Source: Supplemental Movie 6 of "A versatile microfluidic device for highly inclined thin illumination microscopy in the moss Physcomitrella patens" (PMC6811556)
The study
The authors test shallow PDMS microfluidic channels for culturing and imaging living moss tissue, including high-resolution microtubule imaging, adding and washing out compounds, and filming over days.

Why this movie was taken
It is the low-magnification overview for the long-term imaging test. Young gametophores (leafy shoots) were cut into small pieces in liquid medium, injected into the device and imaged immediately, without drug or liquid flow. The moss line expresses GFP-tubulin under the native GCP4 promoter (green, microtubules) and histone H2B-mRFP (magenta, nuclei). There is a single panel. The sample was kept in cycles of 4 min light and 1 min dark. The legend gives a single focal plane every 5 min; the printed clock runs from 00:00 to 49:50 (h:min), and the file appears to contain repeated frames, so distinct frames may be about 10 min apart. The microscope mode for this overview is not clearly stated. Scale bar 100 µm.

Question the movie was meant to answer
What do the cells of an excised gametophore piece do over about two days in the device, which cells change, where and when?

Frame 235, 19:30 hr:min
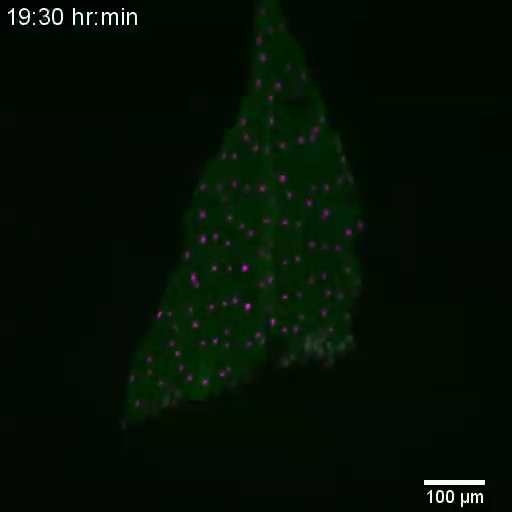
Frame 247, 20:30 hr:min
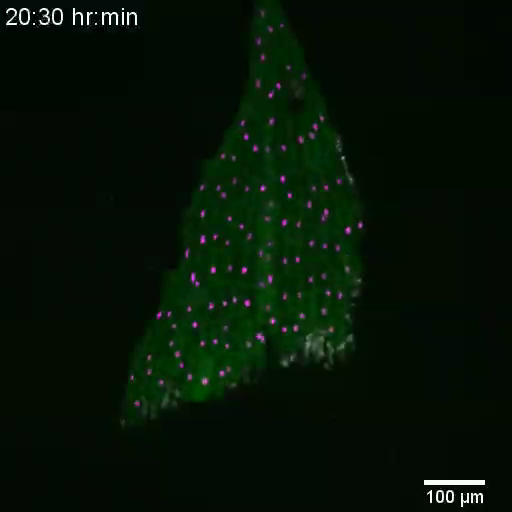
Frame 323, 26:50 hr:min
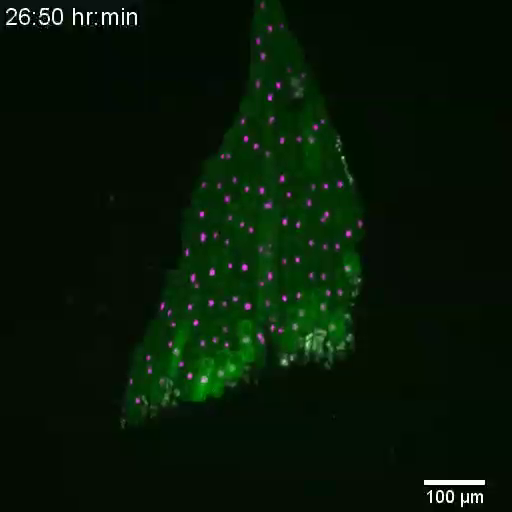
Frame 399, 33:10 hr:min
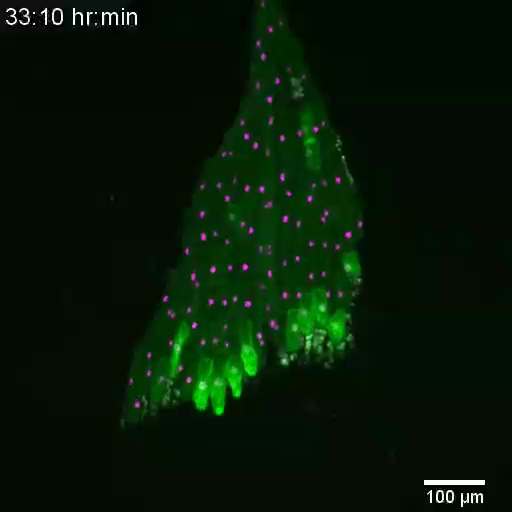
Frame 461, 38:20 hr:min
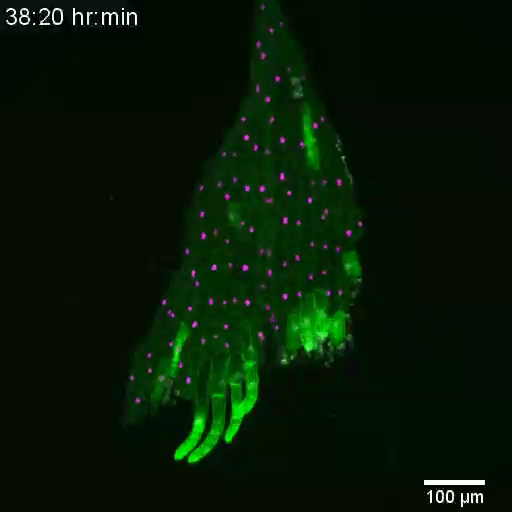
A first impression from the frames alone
First recognisable division is in a cell that never grows out. GFP-tubulin condenses around the nucleus at 29:50 and broadens like a phragmoplast. By 31:20 two H2B signals lie on either side of a bright transverse band. The cell never bulges up to 49:50, while the basal cells bulge and tip-grow hours before their first wall. This suggests that cell-cycle re-entry and tip growth are separable outputs of reprogramming. In other work on isolated leaf cells, tip growth usually comes first. Physical enclosure by neighbours is a simpler alternative to a different fate.

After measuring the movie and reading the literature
Enclosed moss leaf cell divides without visible outgrowth
In a cut moss leaf, one cell inside the blade beside a dead gap divides first and shows no outgrowth in this flat view, whereas the six cut-edge cells that could be followed all grew out before their first new wall.

When a moss leaf is cut, wound-facing cells turn into protonema stem cells, usually by pushing out a tip and then dividing. The tests that would show a cell can skip outgrowth (z-stacks, a fate marker, longer filming, altered enclosure) are not available here, so the finding rests on one cell in one plane.

The division itself is real. Until about 29:15 the cell beside the gap has one H2B signal. From 29:50 tubulin forms an axial spindle-like body, from 30:30 to 31:10 a broad phragmoplast-like mass, and at 31:20 two new H2B signals flank a cross-line that stays. The daughter positions rise from 4-10 to 41-53 while the mother position falls from about 99 to 25. Neighbouring nuclei are all still there.

The order also differs from the cut edge. Of seven leaf cells with a readable first division, six grew out first and one, this cell, showed no outgrowth. It divided about four hours before the first basal wall. A screen that caught the basal phragmoplasts found nothing earlier. Its length stayed at about 56 px.

Three results hold the interpretation back. First, the bright profile narrowed from 13-16 to 9-10 px as the cell brightened, so swelling or growth out of the plane is possible. Second, at least four other brightened cells neither grew nor clearly divided, so enclosure alone does not explain the division. Third, in Supplemental Movie 7 a cell divides at 25:30-25:40 and bulges clearly only in the last two hours or so. Earlier small shifts there are within drift. Division first, growth later, therefore occurs in this preparation without a separate fate.

The literature points the same way. In isolated leaf cells tip growth preceded division in 85 of 91 protruded cells, and protrusion rose from 70% at 48 h to 93% at 72 h, so our cell may be late. Growth without division is known under aphidicolin. The converse is what this cell hints at, against a report that DNA synthesis was seen only in cells with tip growth and division.

The source paper notes tip growth and phragmoplasts in some cells but neither compares their order nor marks this cell. I read this as a confirmed, modest exception in one cell, most likely delayed or hindered outgrowth. Separability as a rule is untested.

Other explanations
1. Growth or swelling out of the focal plane, unseen (about 28%). For: single plane, and bright-profile width falls from 13-16 to 9-10 px while brightness rises. Against: no second tube appears beyond the outline and length is fixed. Edge sharpness does not separate it clearly from the basal tubes. Not excluded.
2. Different fate: lasting proliferation without a tip-growth programme (about 15%). For: no visible outgrowth for about 18.5 h after division. Against: 1 cell, no marker, no second division seen, filming stops.
3. Two original nuclei, drift or compression (<2%). Against: neighbours accounted for, both daughter signals new, tubulin sequence over many distinct frames.

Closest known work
NEAREST: PMC5432521 (opened), Sato 2017. In isolated leaf cells tip growth preceded division in 85 of 91 protruded cells; by inference up to 6 of 91 did not follow that order. 70% had protruded at 48 h and 93% at 72 h, so a cell without outgrowth at 49:50 may be late. EdU was seen only in cells with tip growth and division (21 pairs). Differs: isolated cells, no enclosed cell beside a gap.
PMC5290140 (opened): edge cells protrude and divide about 30 h after cutting; with aphidicolin they protrude without dividing, so growth without division is known. The converse was not in the passages read.
PMC12316476 (opened): cut-facing cells gain tip growth and division; WOX13L acts in tip growth in a pathway proposed to run parallel to STEMIN; some cut-facing cells start and fail.
PMC3344888 (opened): tip growth and cytokinesis about 24 h after dissection.
LEFT AS NEW: one wild-type-background, enclosed leaf cell dividing with no outgrowth seen for about 18.5 h. Ishikawa 2011, Sakakibara 2014 and Ishikawa 2019 are cited there but were not opened.

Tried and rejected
Earlier division: none found by the detector. Further non-growing divisions: none clear in the left inner, right margin and two flanking cells. The faint central cell near (235,260) kept the same three nuclei around it from 281 to 561 and is barely brighter than control. Detector hits in the right cluster at 423-427 and 449-517: growth or movement behind remnants. In-plane elongation into the gap: not found. Out-of-plane test by width and edge sharpness: width narrowed, which goes against a simple 'unchanged cell', and sharpness was not decisive. Searches for division without tip growth in moss leaves gave no direct precedent.

